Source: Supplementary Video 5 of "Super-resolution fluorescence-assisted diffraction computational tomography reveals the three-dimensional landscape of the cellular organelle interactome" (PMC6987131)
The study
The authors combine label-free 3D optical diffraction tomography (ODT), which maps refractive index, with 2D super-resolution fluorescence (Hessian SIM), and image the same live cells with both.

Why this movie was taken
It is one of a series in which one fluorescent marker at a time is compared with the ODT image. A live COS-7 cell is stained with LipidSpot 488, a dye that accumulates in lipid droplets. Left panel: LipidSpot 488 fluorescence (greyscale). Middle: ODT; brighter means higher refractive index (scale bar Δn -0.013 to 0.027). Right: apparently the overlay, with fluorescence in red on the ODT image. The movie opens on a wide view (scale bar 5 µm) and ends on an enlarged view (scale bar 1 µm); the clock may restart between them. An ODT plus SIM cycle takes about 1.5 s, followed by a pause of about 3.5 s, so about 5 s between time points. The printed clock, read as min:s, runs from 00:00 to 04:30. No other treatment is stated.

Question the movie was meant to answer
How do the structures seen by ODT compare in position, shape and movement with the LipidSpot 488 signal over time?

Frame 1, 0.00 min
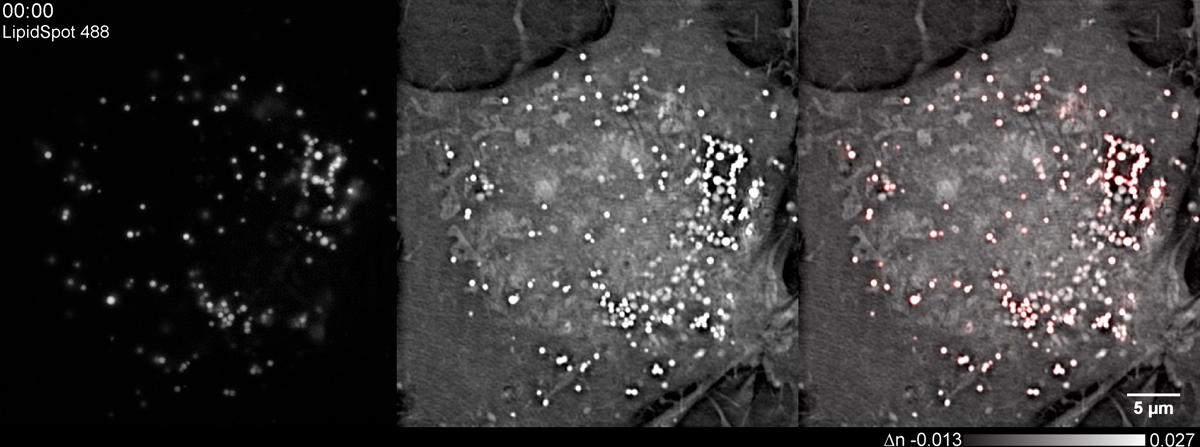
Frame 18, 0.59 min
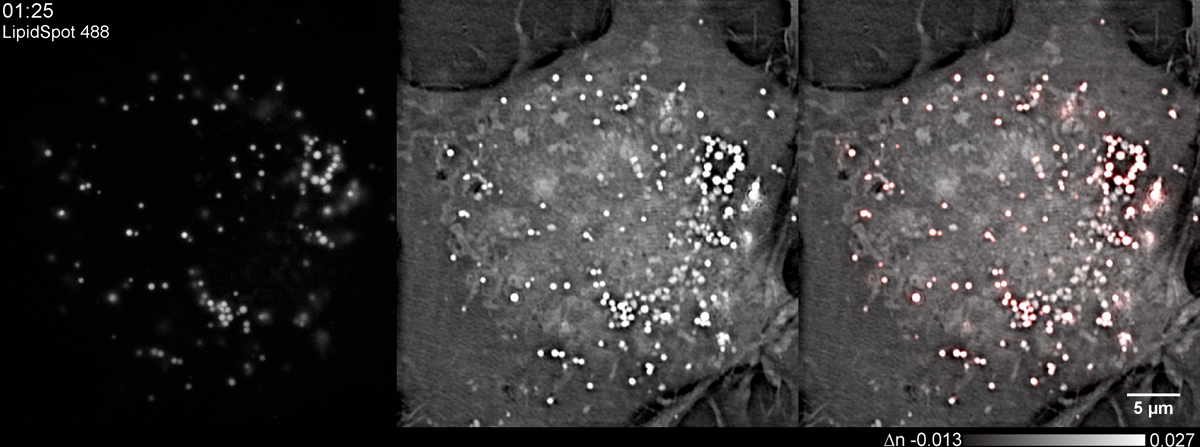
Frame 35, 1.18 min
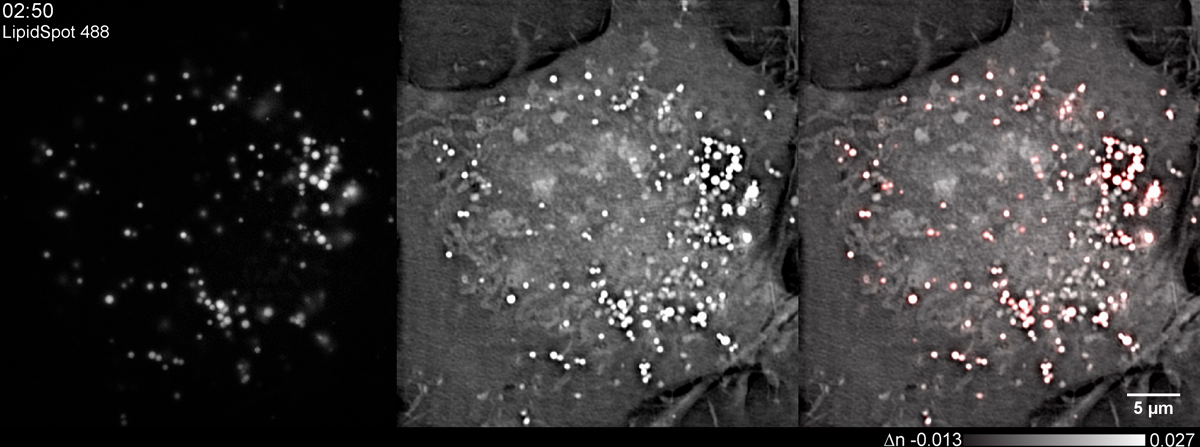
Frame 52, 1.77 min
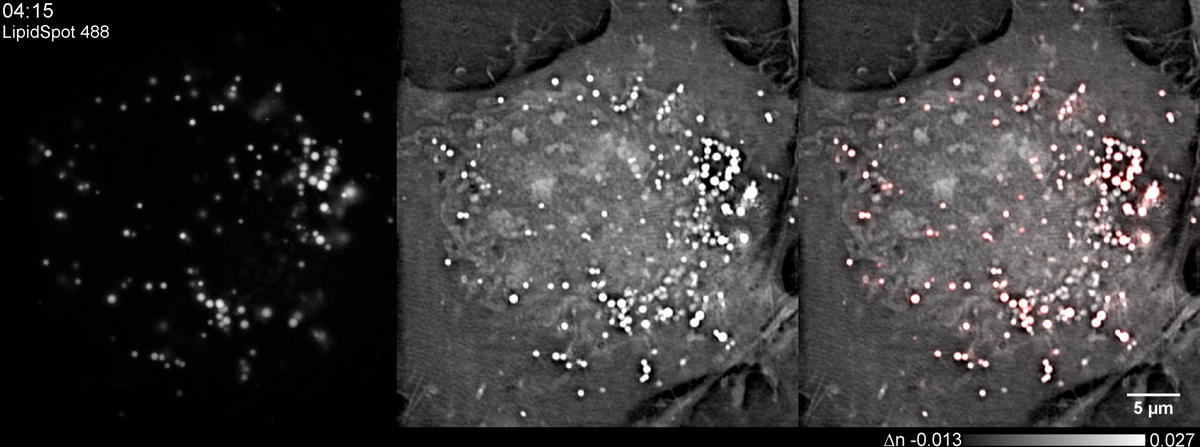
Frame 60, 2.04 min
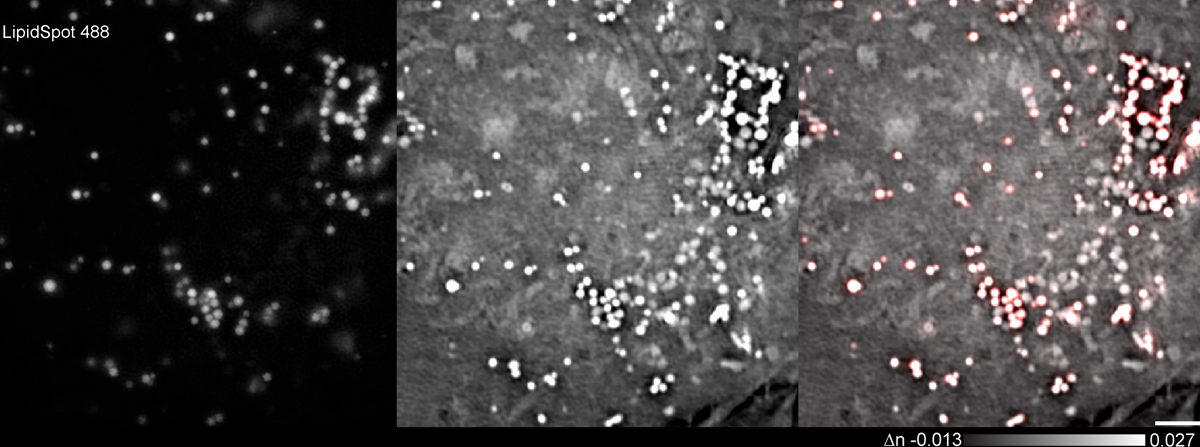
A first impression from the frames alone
Repeated abrupt lipid droplet coalescence in a nominally unperturbed COS-7 cell, at a rate that looks unsustainable. Seen: many touching droplet pairs become one larger, round, lasting droplet within one or two 5 s cycles. Several products have widths close to volume conservation, and the ring falls from about 23 to about 18 resolved LipidSpot spots in about four minutes while total signal stays roughly level. Established: monolayer-coated droplets usually resist coalescence, and CIDE-type transfer is gradual. Inference: at this rate the crowded small-droplet population could not persist for long, so the fusion-prone state probably began recently, perhaps through dye, light, lipid load or scarce surface phospholipid. The background mentions no fusion.

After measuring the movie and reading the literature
Touching fat droplets fuse in a stained cell
In the one cell filmed with a fat-droplet dye, about fourteen clear and four less certain pairs of touching fat droplets snapped together into single larger ones within four and a half minutes, but whether the dye or the light caused this was not tested.

What could not be tested comes first: there is one LipidSpot cell, no stained-dark or unstained match, no 3D stack, and no reliable fusion count in the other movies. The cause is therefore open.

Lipid droplets are oil spheres coated by a single phospholipid layer, and touching droplets usually stay separate. In this cell many did not. I accepted 18 pairwise mergers in 4.5 minutes, about 14 of them secure. The clearest is an isolated pair of about 560 nm droplets that becomes one of about 757 nm between two frames; two chain pairs follow. In all three events measured, fluorescence is kept within 6% and diameter is within 7% of volume conservation. Label-free ODT shows the same change from pair to sphere, but its saturated signal falls by 14-23%, so it cannot confirm conservation. In two events SIM shows a sphere while ODT of the same cycle shows a pair or smear, suggesting merging within about 1.5 s if ODT comes first. One reported peripheral pair never fuses.

Whether the rate is abnormal is less certain. Droplet p90 diameter rises 573 to 658 nm here, more than in any of four comparison movies (+5 to +29 nm). LysoView is flat. But the lamin, MitoTracker and unlabelled movies all lose droplets and gain some mean size, and the lamin cell's mean grows by 7% against 10% here. Focus or movement could do that, and so could fusion. Published untreated cells fuse little, which keeps 'above ordinary' at about 0.65.

'Began recently' is an inference. Fourteen of 18 events lie in the first half (p=0.03), which fits either a fading burst or using up the readiest pairs. Dye plus light is my favoured cause at about 0.4, since laser-associated fusion of dye-stained droplets is reported. Events are not time-locked to the flash (about 3 of 16, chance about 30%), which speaks against an instant trigger. Variation between cells is about equally likely. Phospholipid shortage cannot be judged from these pixels.

The paper shows this field as one still, Fig. 3c, uses it to identify droplets, and discusses fusion only of vacuoles. The nearest paper opened is PMC11672300. What is left as new is a further case, with ODT as a second witness, in a routine staining movie. It is useful as a caution. The deciding experiment is ODT-only fusion counts in unstained, stained-dark and stained-lit cells.

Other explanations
1. Stacking in depth, drift or focus: 0.05 for clean events, perhaps 0.3 for some ring events. Two channels agree, SIM signal is kept, products are larger, round and lasting. For it: only one plane is shown and ODT sums fall.
2. Ordinary cell-to-cell variation (crowding, droplet size, health of this cell) with no role for dye or light: about 0.4. For: one stained cell, more contacts than LysoView, drifts of the same sign in 3 of 4 comparison movies. Against: the lamin cell, with larger droplets, kept large-droplet number at 5.3 to 5.2.
3. 488 light alone, any label: about 0.15. For: weak drift in the MitoTracker and lamin movies. Against: LysoView flat; no time-lock to the flash. The unlabelled movie, with no 488, drifts too.
4. Gradual CIDE-type transfer: below 0.03; steps finish within one or two cycles between partners of similar size in the three measured cases.
5. Front-loading as a burst that is ending, or as depletion of the readiest pairs (contacts 21.4 to 18.5): cannot be separated.

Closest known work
Nearest: PMC11672300 (opened): LD-LD fusions in repeatedly laser-bleached areas of dye-stained HeLa cells, 'likely due to intense laser perturbation'. Same: dye plus light, droplet pairs fuse. Differs: other dyes, deliberate intense bleaching, no label-free channel in the passages read. It also cites earlier LD-FG SIM work reporting LD fusion modes (not opened).
PMC3009727 (opened): two-to-one LD fusion with strict criteria; low baseline, drug-triggered fusion that starts and then stops. Differs: high-dose chemical fusogens; NIH-3T3, MEF, adipocytes; BODIPY-stained MEFs with clustered droplets did not fuse in 30 min.
PMC9800742 (opened): cites STED imaging of nascent-droplet fusion with a dye.
PMC10866454, PMC12692553, PMC11901133 (abstracts only): phospholipid shortage or monolayer composition alters droplet coalescence.
Left as new: only that such fusions are in this LipidSpot 488 movie, seen also by label-free ODT. No paper found linking LipidSpot to fusion in one dedicated search.

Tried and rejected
ODT-only fusion detection: 41 hits, unreliable because the display saturates; hence no fusion count in control movies. Time-locking to the SIM flash: none seen, small sample, approximate denominator. Half-max radii failed on pairs, replaced by disc fits. Enlarged-field spot count rose during the pass (about 28 to 38 at the low threshold), against a simple fall; droplets enter the field and weak spots are counted, so I did not use it, and no clean local count exists there. Whole-field SIM spots at sigma 2 fell only from about 155 to 141. Unlabelled Video 1 (dividing cell, 10 s cadence) compared over its first 8 min only; its p90 later rises and falls with aggregates and focus. SIM saturation is 20-47 pixels per wide frame and total fluorescence shows no steady bleaching. Illumination dose is not given in the passages read, so equal light dose between movies is assumed, not known.

